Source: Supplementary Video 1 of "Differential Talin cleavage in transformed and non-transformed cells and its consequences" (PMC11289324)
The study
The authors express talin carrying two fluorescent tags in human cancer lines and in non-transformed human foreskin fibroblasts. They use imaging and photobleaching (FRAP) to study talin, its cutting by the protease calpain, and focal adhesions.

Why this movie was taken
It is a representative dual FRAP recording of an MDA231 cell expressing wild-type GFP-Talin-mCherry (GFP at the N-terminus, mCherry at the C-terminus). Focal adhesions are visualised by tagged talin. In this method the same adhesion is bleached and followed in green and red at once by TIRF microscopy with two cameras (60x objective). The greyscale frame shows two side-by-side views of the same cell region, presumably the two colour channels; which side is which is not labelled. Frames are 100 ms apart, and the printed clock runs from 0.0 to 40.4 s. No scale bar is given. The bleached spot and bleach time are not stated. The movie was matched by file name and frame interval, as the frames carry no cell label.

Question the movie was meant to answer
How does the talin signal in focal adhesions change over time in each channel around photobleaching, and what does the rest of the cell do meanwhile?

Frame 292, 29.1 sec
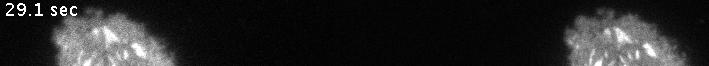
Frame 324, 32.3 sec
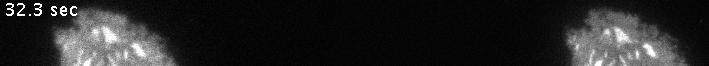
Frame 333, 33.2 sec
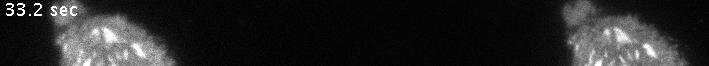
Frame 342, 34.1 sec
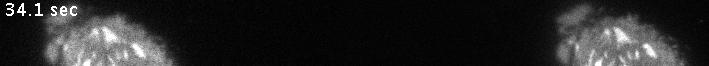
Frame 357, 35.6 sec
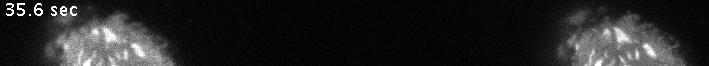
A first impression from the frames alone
Protrusion site travels sideways around the cell edge, like a circus movement, rather than blebs arising independently. Seen: a broad lobe surges out beyond the bleached site by 32.3 s, its far-corner end becomes a stalked bleb by 33.2 s, this spreads past the corner by 33.5 s, and a new rounded patch appears round the corner on the side margin by 34.0-34.1 s. Each step lies next to the last and in the same direction, while the earlier region draws back. The first large bleb (19.9-21.3 s) also drifted sideways along the edge, but in the other direction, toward the flank, and budded on that side. Known: in some blebbing cells a bulge travels round the circumference as cortex re-forms behind and tears ahead. Inference: the notes treat these as separate vents; one laterally propagating cortex-membrane detachment would explain order, direction and the draw-back behind. If so, both directions are possible in one cell within about 13 s.

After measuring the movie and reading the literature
Two cancer cell blebs spread sideways, one way
In one breast cancer cell, both of the two large balloon-like bulges seen spread along the cell edge in one direction only, in opposite directions to each other, and then stalled; why they did so was not tested.

A bleb forms when membrane comes off the contractile cortex and cytoplasm pushes it out. The first reader proposed that in this MDA231 cell the site of blebbing travels round the edge.

What could not be tested comes first: there is no membrane, actin or ezrin marker, no depth information, no full perimeter and no second MDA231 movie. Mechanism is therefore inference.

What is seen holds for 2 of 2 large blebs, out of 6 protrusions timed, in one cell. I unwrapped the margin 7 px outside the resting edge and timed the signal at each point. The late event starts as a broad lobe outward of the bleached site at 31.7-32.1 s and reaches the side margin at 34.1 s, in order (rho 0.95-0.99, about 36-38 px/s). The earlier bleb runs the opposite way from about 19.5 to 21.2 s (rho -0.94 to -1.00, about 27 px/s). A balloon on a fixed neck should widen both ways; these spread 26-43 against 0-3 px, and 57-74 against 0-4 px for the tip of the second (8-36 px on the short side if its first broad lobe is counted). There are no repeated frames and drift is at most 0.35 px.

Several measurements go against a simple travelling wave. The late front stalls short of the bright corner at frames 336-339 and restarts below it as a new round patch at 340-341. The draw-back behind is clear in the first bleb but weak in the tip of the second (rho 0.30-0.68). On a contour at 4 px the first bleb shows no order, since a small earlier protrusion sets the onsets. A lobe at 28-31 s does not travel, and three small ones are inconclusive. Both large blebs stall and shrink; neither circles.

One-sided peeling with repair behind is the leading account (about 0.5). A chain of blebs, each setting off the next, is a serious rival (0.25), above all for the last hop. A bleb rolling on to the glass remains possible (0.15), as a dark band separates blebs from the body. 'Circus movement' overstates a short sideways run.

HFF edges are quiet and the A375P crop shows no clear edge. I found nothing on it in the source text searched, supplement text or Figures 2 and 3. The nearest papers opened report spontaneous MDA-MB-231 blebbing (PMC9016622) and bleb growth by spreading adhesion failure (PMC5709380). What is left is a timed detail of a known behaviour.

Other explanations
1. A chain of neighbouring blebs, each setting off the next (about 0.25 overall; about 0.5 for the last hop of E2). For: stall and jump at the corner, new round patch at frames 340-341, a second bud on the far end of E1 at frames 212-216. Earlier small protrusions also lay in both paths (positions ~29-47 at 17-19 s before E1; ~130-158 at 28-31 s before E2), so pre-weakened sites are possible. Against: onset advances smoothly within E1 and in E2 from 33.1 to 33.6 s.
2. TIRF geometry: a bleb out of the evanescent field that rolls or tips on to the glass (about 0.15). For: a dark band separates blebs from the body; no z data. Against: E1 is continuous with the edge at frames 198-206.
3. Lateral lamellipodial wave (about 0.05), as the legend's 'hyperactive lamellipodia' suggests. Against: round shape, fill in 1-2 s, retreat in place.
4. Independent random sites (about 0.03): block shuffle p<0.001 for E2, 0.001-0.01 for E1. The blocks lie in one connected object, so this rejects disorder, not a chain.
5. Artefact (under 0.01). Light or bleach damage as the trigger of blebbing is not excluded: only 0.6 s was recorded before the bleach.

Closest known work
Nearest opened: PMC9016622 (passages): a subset of MDA-MB-231 cells bleb spontaneously; actin-free blebs expand typically within 30 s and retract in about 2 min; blebbing needs myosin. Same line and protrusion type; here faster, and sideways spread is not in the passages read.
PMC5709380 (passages): model plus experiment in which membrane-cortex adhesion failure propagates and blebs grow by successive rupture. Same proposed mechanism; one-sided, opposite-direction spread not in the passages read.
PMC3989058 (review), PMC4632591 and PMC12687775: opened by keyword, nothing on travelling blebs.
PMC2064524 (Charras 2006): not in the open collection. Circus movement in embryonic cells and travelling-bleb models are recalled from memory; searches did not return them.
Left as new: timed one-sided spread, both directions, in one adherent MDA231 cell; a detail of a known behaviour.

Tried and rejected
Polar edge plot: same diagonals, but distorted for overhanging blebs. The 4 px contour fails for E1 (rho -0.20) and is reported as a result against. Left-view E2 area and intensity were dropped because the clock overlaps them. Steady circling was rejected: both blebs stall and the 28-31 s lobe shows no ordered spread. Conversion to um/s was not used: pixel size is not stated in what I read, and Video 3's clock (61.8 s at frame 207) does not fit its stated 100 ms interval, so the time base may be uncertain.

